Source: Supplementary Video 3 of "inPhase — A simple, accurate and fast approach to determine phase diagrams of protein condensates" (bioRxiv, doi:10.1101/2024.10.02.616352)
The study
The authors determine protein phase diagrams at defined salt and temperature by measuring, in a closed container of known volume, how much of that volume is condensed phase. They use purified FUS and PGL-3, enclosed in water-in-oil emulsion droplets on a temperature-controlled microscope stage. No cells are filmed here.

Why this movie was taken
It is one of four temperature-shift experiments on FUS at different salt and protein concentrations. It shows one emulsion droplet (the large disc) containing 7.9 µM FUS::GFP in 200 mM KCl, pH 7.4. The protocol takes the sample from about 35 °C to 10 °C and back; whether this clip covers all of it is not certain. Each frame is a maximum projection of a spinning-disc fluorescence stack (1 µm z-steps, 40x objective), recorded every 10 s. The signal is FUS::GFP fluorescence in false colour, apparently dark blue for low and yellow for high. Time (mm:ss) is printed top left, temperature top right. Scale bar 5 µm according to the supplement.

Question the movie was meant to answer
Does the distribution of FUS::GFP in the droplet change with temperature, and if so, when, at what temperature, and is any change reversible?

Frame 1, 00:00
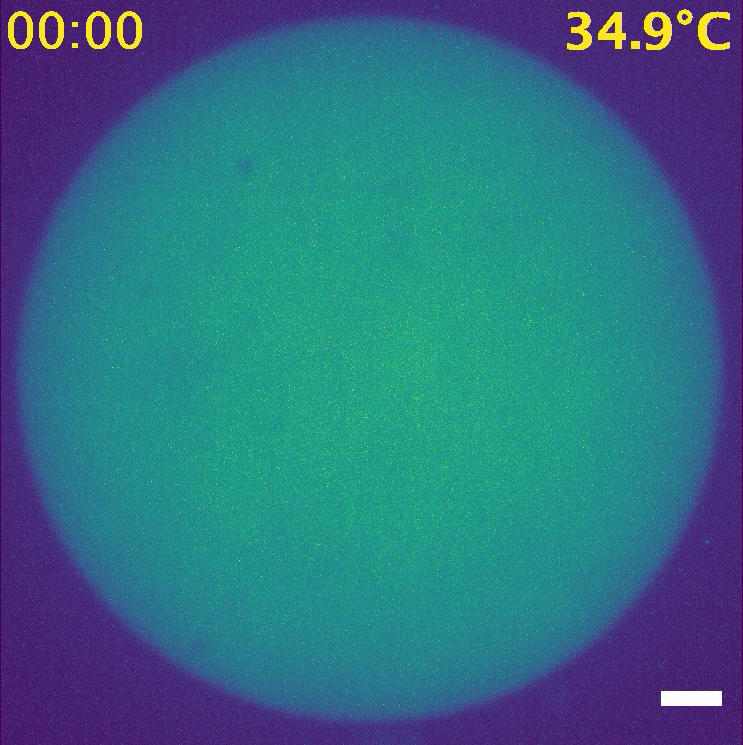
FUS::GFP is dissolved, with no visible condensates at 34.9 °C: its fluorescence spans the aqueous droplet without compact bright bodies. The gentle fall-off toward the edge probably reflects the droplet's curvature and out-of-focus light, while the pixel-scale speckle looks like noise picked out by maximum projection, so neither indicates demixing. Clusters below the resolution limit cannot be excluded.

FUS is an RNA-binding protein with a disordered, tyrosine-rich prion-like domain and arginine-rich RGG regions. In other work, many weak contacts between these residues, particularly tyrosine and arginine, let FUS molecules hold one another in a liquid condensed phase once their concentration exceeds saturation. Salt at around 200 mM weakens the electrostatic part of this attraction, and warming generally favours the mixed state of FUS because dispersal gains entropy.

The surrounding oil, where signal is low, makes the droplet a closed container, so total protein should stay fixed at 7.9 µM; any condensate must draw on the dissolved pool. Cooling therefore probes whether the saturation concentration falls below 7.9 µM, and rewarming tests whether the condensates redissolve. This uniform state is the reference for both, and is what a one-phase system would look like.

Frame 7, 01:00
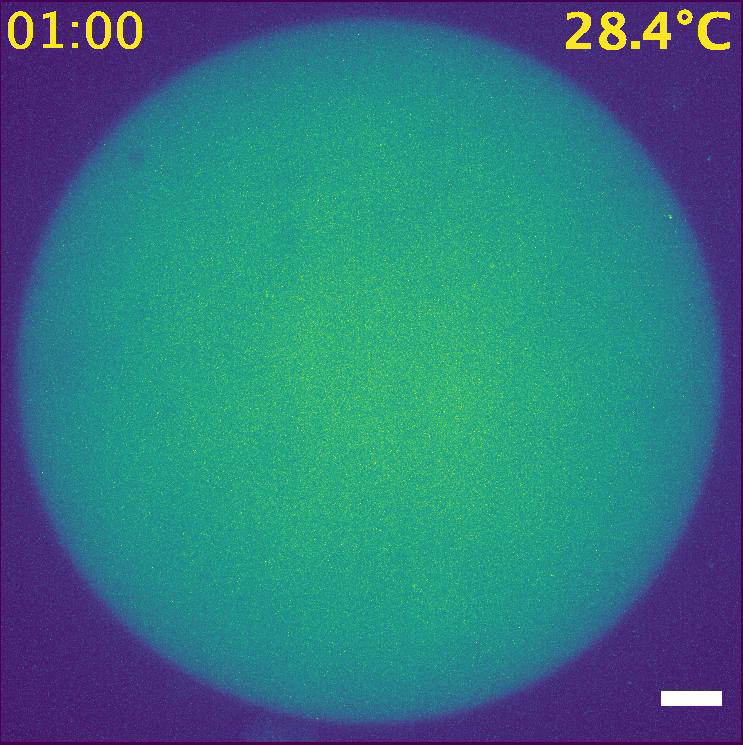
FUS::GFP remains in one visible phase as cooling begins. The sample stays near 35 °C until 00:20, then falls at an increasing rate to 28.4 °C by 01:00, yet no population of compact bright bodies appears and no region is depleted. A lone speck has appeared just inside the droplet's rim. It could be a first condensate or a stray particle, and one speck is not convincing evidence of demixing.

The dissolved signal does rise gradually as the temperature falls, by a little over a tenth, most clearly in the droplet's centre. Because the droplet is closed and its outline barely changes, this probably does not mean more protein: in other work, enhanced GFP variants emit more strongly when cooler (PMC6525231), and a focus shift could contribute.

FUS attractions have probably strengthened, but either the saturation concentration still exceeds 7.9 µM at 28.4 °C, or the solution is already supersaturated and has yet to nucleate condensates large enough to see. With cooling this fast, the temperature at which condensates first appear may lie below the true phase boundary.

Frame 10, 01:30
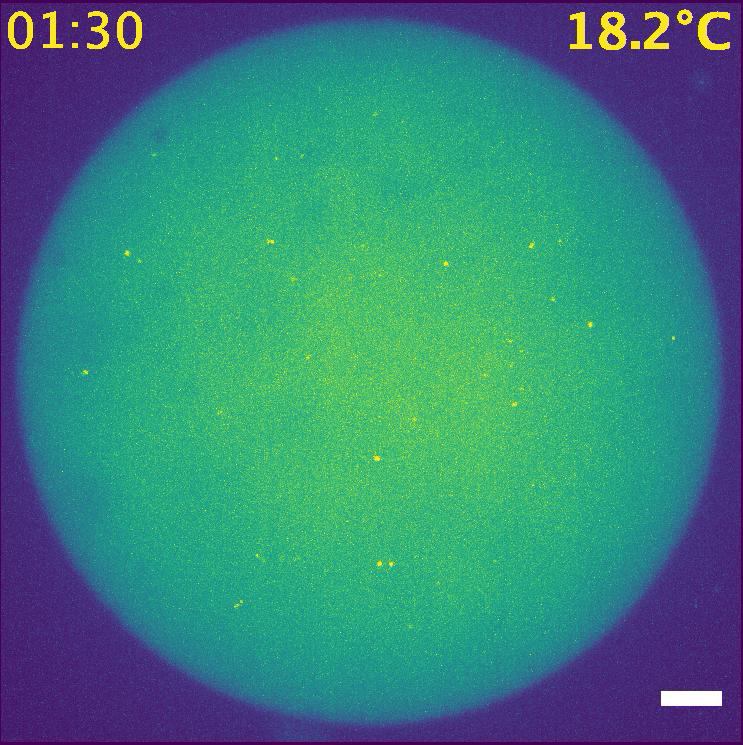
FUS::GFP begins to demix: at 18.2 °C roughly twenty compact bright bodies lie scattered across the aqueous droplet. Isolated candidates appear at 25.4 °C (01:10), a few faint ones at 21.8 °C (01:20), and the clearest increase in number and brightness comes in the last 10 s. Cooling has probably lowered the saturation concentration below 7.9 µM, so FUS attractions outweigh the entropy of mixing and chance clusters can grow into stable condensates. Nucleation lag and the detection limit mean the true boundary may be warmer than 21.8 °C.

The condensates, at most about half a micrometre across, are near the resolution limit. Some paired spots may be one condensate diffusing during the z-stack. The dissolved signal still brightens, so depletion is not yet visible, as expected when condensates occupy so little volume.

A speck just inside the rim is present again at 01:10 and 01:20, somewhat displaced each time, so the one seen at 01:00 was probably a lasting body drifting along the rim rather than noise.

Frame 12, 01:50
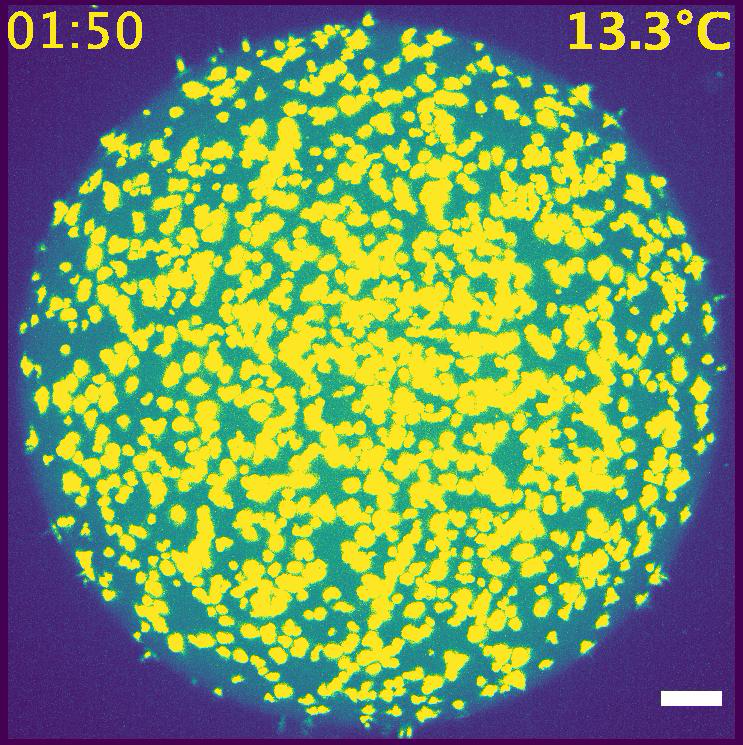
FUS::GFP now demixes throughout the droplet, with nucleation and growth running together. About twenty condensates become a few hundred by 15.5 °C (01:40), many already about 1 µm across, and many more crowd the droplet by 13.3 °C. Continued cooling probably lowers the saturation concentration faster than the existing condensates can absorb the excess FUS, so new ones keep nucleating while older ones grow, probably by capturing FUS diffusing from solution and perhaps by fusing.

The dissolved pool is now visibly depleted: signal between condensates dims, most clearly by 01:50, although cooling should brighten GFP. This is the expected cost of condensation in a closed container and argues against mere brightening of existing particles.

Condensates appear across the droplet's width, with no obvious preference for the oil boundary. Their apparent coverage overstates condensed volume, because the projection stacks depths and the display is saturated. Lobed shapes could be fusion, clustering, overlap or movement during the z-stack, so they do not establish liquidity.

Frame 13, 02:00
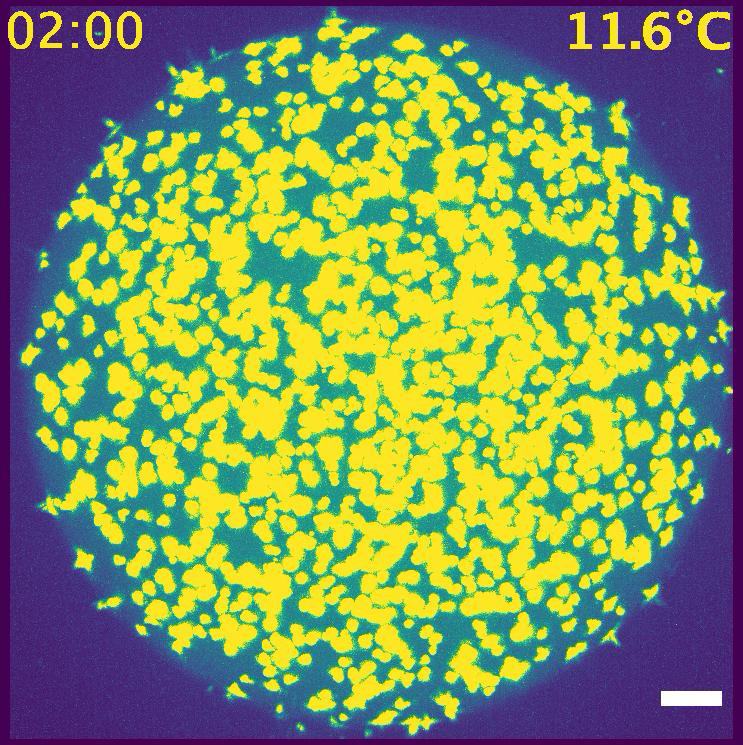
FUS::GFP condensation continues as the sample cools to 11.6 °C, but the balance seems to shift from nucleation toward growth. The smallest condensates become scarcer and typical bodies somewhat larger, about 1 to 1.5 µm across, without another obvious surge in number. The dissolved pool keeps paying for this growth: signal between condensates falls by roughly another tenth in these 10 s, both in the interior and toward the rim. Cooling brightens GFP and nearby condensates add glow, so the true loss is probably larger. Existing condensates probably now take up excess FUS quickly enough to keep supersaturation too low for much new nucleation.

The condensates are mobile: their arrangement is so reshuffled after 10 s that individuals cannot be matched. Brownian motion could carry micrometre-sized bodies a few micrometres in that time, though flow may contribute. Such encounters allow coalescence, but no fusion can be followed here, and clusters and rings may be projected neighbours.

The star-like shapes near the rim probably come from refraction at the curved oil interface, and are not evidence of FUS fibres.

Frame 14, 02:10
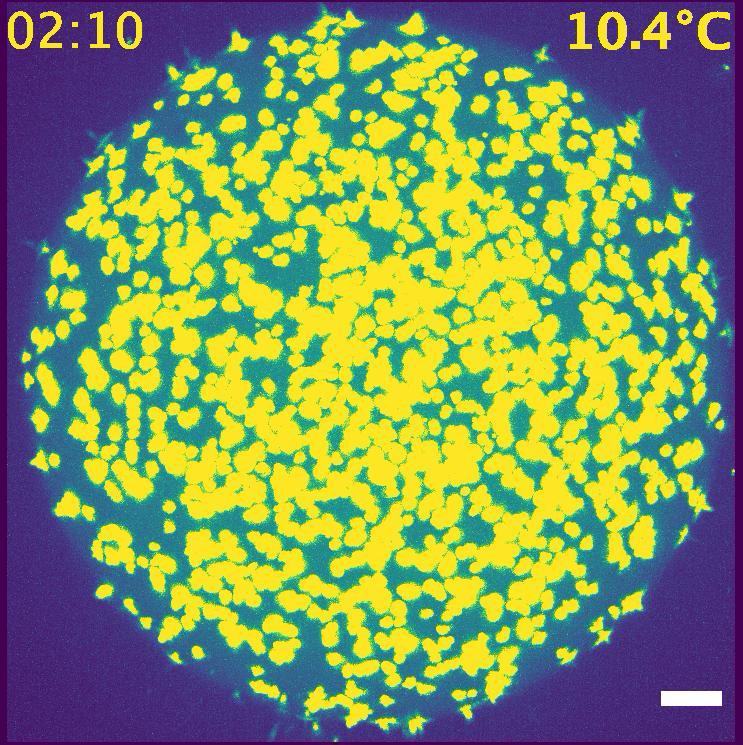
FUS::GFP stays strongly demixed at 10.4 °C, but the change is slowing. Cooling has eased to 1.2 °C in these 10 s, from 1.7 °C in the previous 10 s, so the saturation concentration is probably falling more slowly and less excess FUS is left to condense. The condensates are at most slightly larger, still mostly 1 to 1.5 µm, with no new crop of tiny ones, which supports the shift away from nucleation. The dissolved pool still dims, but by only about a twentieth, less than half the loss of the previous 10 s, so most of the visible transfer of FUS into condensates had probably happened by 02:00.

The condensates have again reshuffled and remain dispersed, so growth by fusion cannot be separated from uptake of dissolved FUS. A straight row of similar, evenly spaced bodies on one side may be a single condensate drifting through successive z-slices. Such repeats would inflate both the apparent number and coverage, and could explain some of the lobed shapes and chains.

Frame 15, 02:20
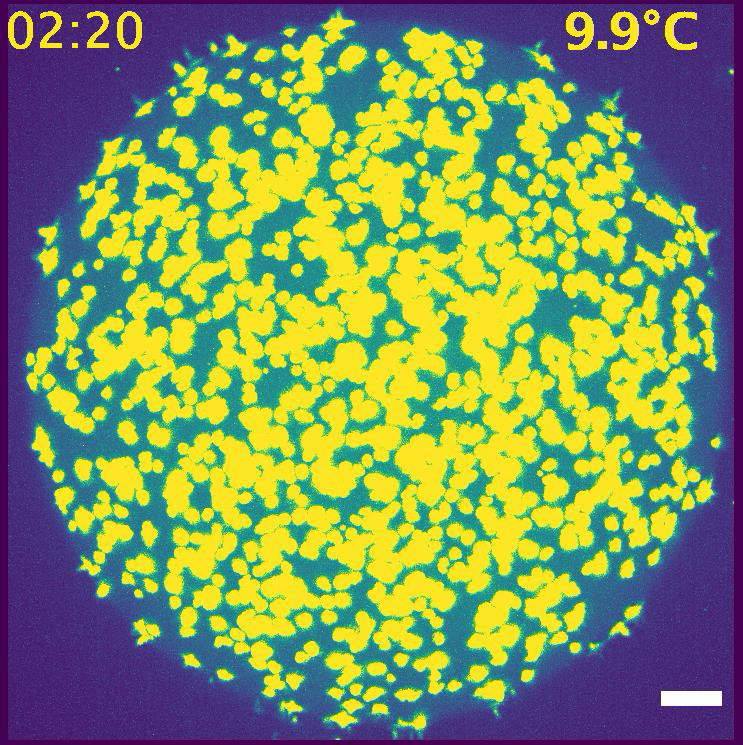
FUS::GFP has nearly stopped redistributing: the sample cools only 0.5 °C, to 9.9 °C, and condensate size, apparent number and the dissolved signal show no change clearly larger than frame-to-frame variation. With the saturation concentration now probably falling very little, the dissolved pool has little excess FUS left to give up. The two phases therefore appear close to balance, although a slow approach to equilibrium could look the same over 10 s.

The condensates remain mobile and are again rearranged throughout the droplet. The evenly spaced row seen at 02:10 is gone, which fits one drifting condensate but could also be a dispersed chain. Coalescence could continue even without further FUS uptake, since fewer, larger condensates have less surface, but no fusion can be followed here.

Condensates still extend to the rim. If the droplet is roughly spherical, most have not yet collected at its bottom, although the projection would hide slower settling.

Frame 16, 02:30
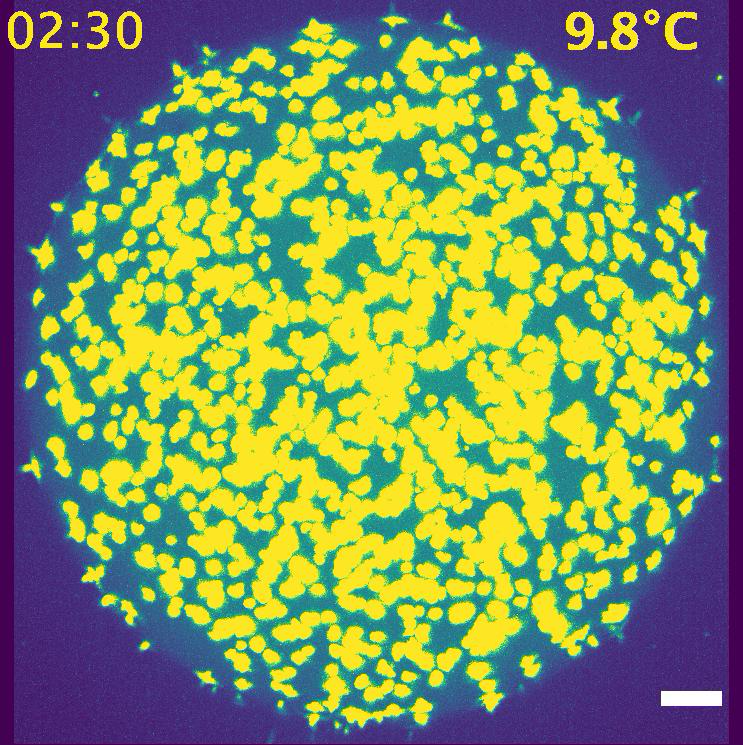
FUS::GFP now sits at an almost constant temperature, cooling only 0.1 °C to 9.8 °C, and the two phases show no clear further exchange of protein. Typical condensate size is similar, no new crop of tiny bodies appears, and the dissolved signal in the gaps is unchanged within frame-to-frame variation. This strengthens the case that the phases are near balance, because the saturation concentration should now be almost fixed. Slow coarsening, by coalescence or by FUS passing from small to large condensates, could still be under way but is too slight to detect over 10 s.

The condensates keep moving and have rearranged again. Some patches near the droplet's centre look broader and longer, but their scalloped outlines suggest several bodies touching, or overlapping in projection. In other work, small, fresh FUS condensates usually round up within seconds of fusing, so these patches are not good evidence of completed fusion.

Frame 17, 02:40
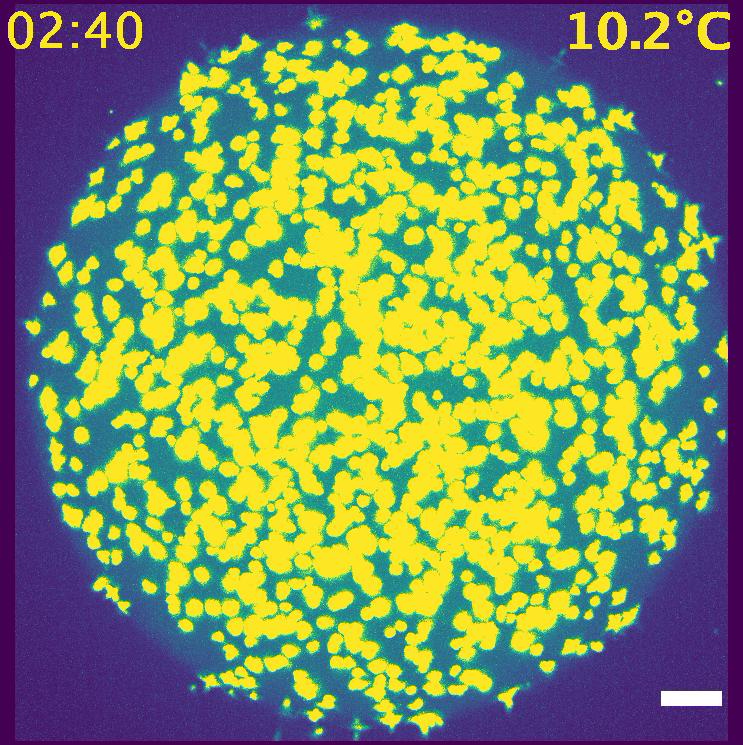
FUS::GFP stays demixed as the temperature turns upward for the first time, from 9.8 to 10.2 °C. Typical condensate size, apparent number and the dissolved signal between condensates show no change beyond frame-to-frame variation. Warming should raise the saturation concentration slightly and return some FUS to solution, but 0.4 °C is probably too small a step to show, especially as the saturated display hides small losses from condensates. This could be the start of rewarming or just the stage settling after a slight undershoot, so it does not yet test reversibility.

The condensates have reshuffled again and still extend to the rim, so they have not locked into a fixed network spanning the droplet. The broad patches near the centre at 02:30 cannot be recognised in the new arrangement, which fits temporary contact or projected overlap better than completed fusion, although individual condensates cannot be followed.

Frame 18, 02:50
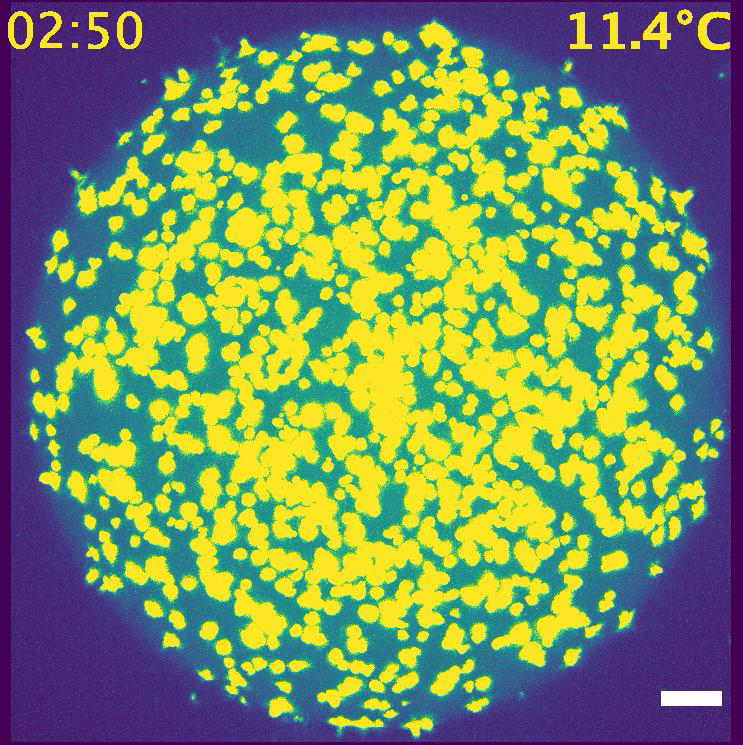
FUS::GFP remains strongly demixed, but rewarming is now unmistakable and the first FUS is returning to solution. The 1.2 °C rise to 11.4 °C shows that the upturn at 02:40 was the start of the warming ramp, not the stage settling. The condensates cover about 8% less of the droplet, a larger step than in any of the previous three intervals, and the solution between them brightens slightly across most of the droplet, although warming should dim GFP. Loss from one phase and gain in the other fit a rising saturation concentration: weaker net FUS attraction lets condensates lose protein. Individual bodies are at most slightly smaller, still mostly about 1 to 1.5 µm across.

The sample is now back near its 02:00 temperature (11.6 °C), and the dissolved signal is also back near its 02:00 level. At this temperature the two phases therefore share FUS in much the same way whether reached by cooling or warming, as a reversible system close to equilibrium should. The harder test lies closer to the boundary.

The condensates have reshuffled again. A few broader bodies, 2 to 3 µm across, could be products of coalescence, but overlap in the projection is equally possible.

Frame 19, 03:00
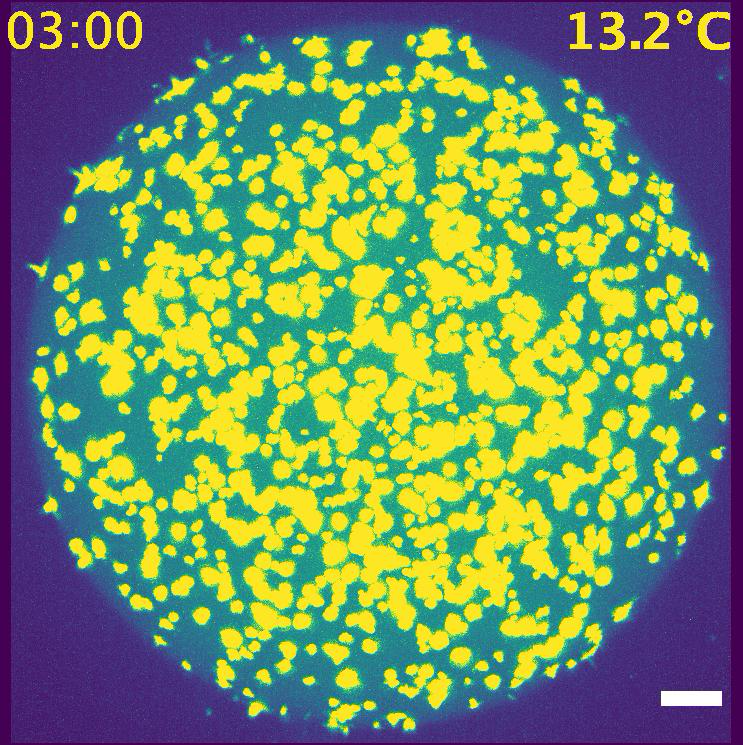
FUS::GFP is still strongly demixed at 13.2 °C, but dissolution is gathering pace as warming speeds up to 1.8 °C in these 10 s. The condensates cover about an eighth less of the droplet than at 02:50, typical bodies are slightly smaller, and more small ones lie among them. The solution between condensates brightens clearly, against the thermal dimming of GFP. Overlapping less in projection could open the gaps, but would not brighten the solution, so the rising saturation concentration is probably drawing protein out of the condensates.

The sample is now back at almost the temperature of 01:50 (13.3 °C), when condensates were still multiplying and mostly about 1 µm across. Persistence here is therefore expected, not evidence of irreversibility. The dissolved signal is a little lower than on the way down, as expected if FUS was then still supersaturated. A somewhat coarser, less numerous population than on the way down would fit growth and coalescence in the cold. A few broad, fairly smooth bodies about 2 to 4 µm long are candidates for merged condensates, but no fusion was caught, and drift during the z-stack could stretch them.

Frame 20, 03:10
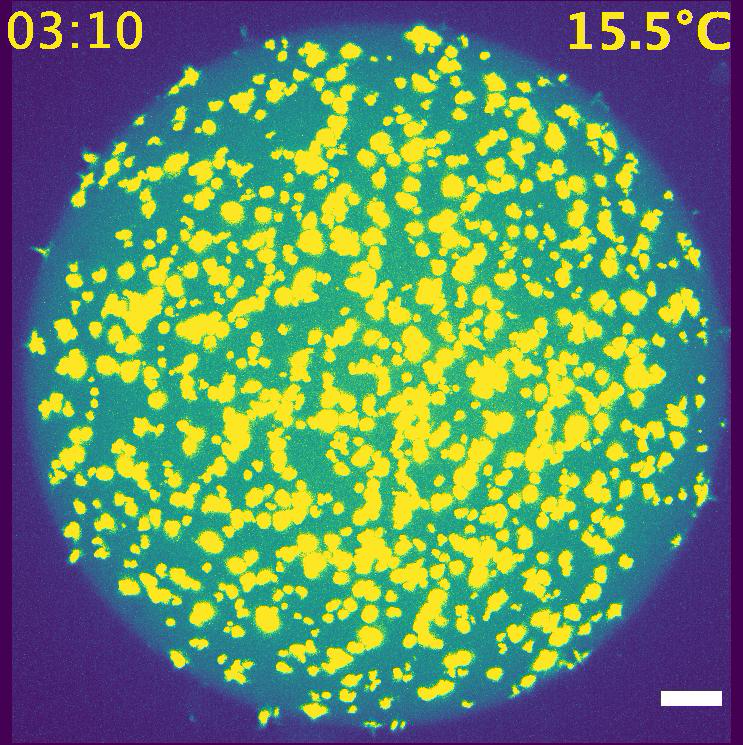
FUS::GFP is now plainly returning to solution as the sample warms 2.3 °C to 15.5 °C, in the strongest sign so far that demixing is reversible. The condensates cover about a quarter less of the droplet than at 03:00, many individual bodies are smaller, and the gaps are wider. The signal between condensates rises further throughout the droplet, although warming should dim GFP slightly. Loss from one phase with gain in the other is what a closed droplet should show if the saturation concentration is rising, and reduced overlap alone would not explain the brighter solution.

At this same temperature during cooling (01:40), FUS had nucleated only a few hundred condensates and the solution had barely begun to lose protein. The abundant condensate and dimmer solution here therefore probably reflect mainly delayed nucleation and growth on the way down, although time needed for FUS to leave condensates on warming could add to the difference.

Small bodies persist among larger ones, so dissolution is still partial.

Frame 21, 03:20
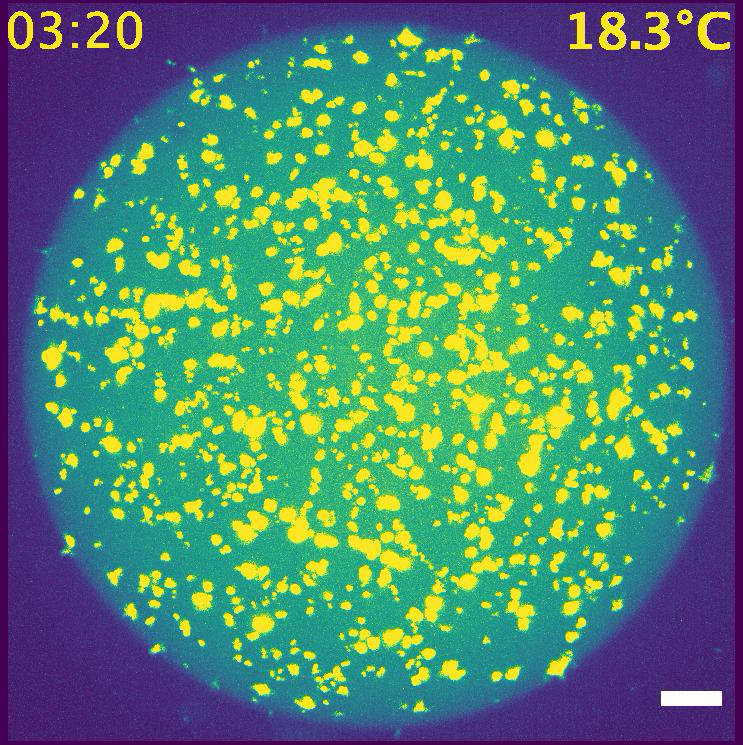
FUS::GFP is dissolving faster as warming speeds up to 2.8 °C in these 10 s, reaching 18.3 °C. The condensates shrink across the whole droplet: many are now about 0.5 to 1 µm across, and coverage drops by nearly half. The solution between them brightens again, against the expected thermal dimming of GFP. Because volume scales with the cube of diameter, the fall in typical apparent diameter, a little over a quarter, would mean that a condensate has lost more than half its volume. The saturated display prevents exact sizing, as condensates losing brightness would also look narrower.

The small bodies, now more common, are probably shrunken survivors, since rising temperature should not favour new nucleation. Hundreds of condensates remain, whereas cooling showed only about twenty at 18.2 °C (01:30). Late nucleation on the way down probably explains much of this wide gap. Slow release on the way up could add to it, though FUS should diffuse out of bodies this small within seconds. The sample is unlikely to trail the displayed temperature by much, because dissolved GFP brightened promptly when cooling began. Neither branch alone marks the equilibrium boundary.

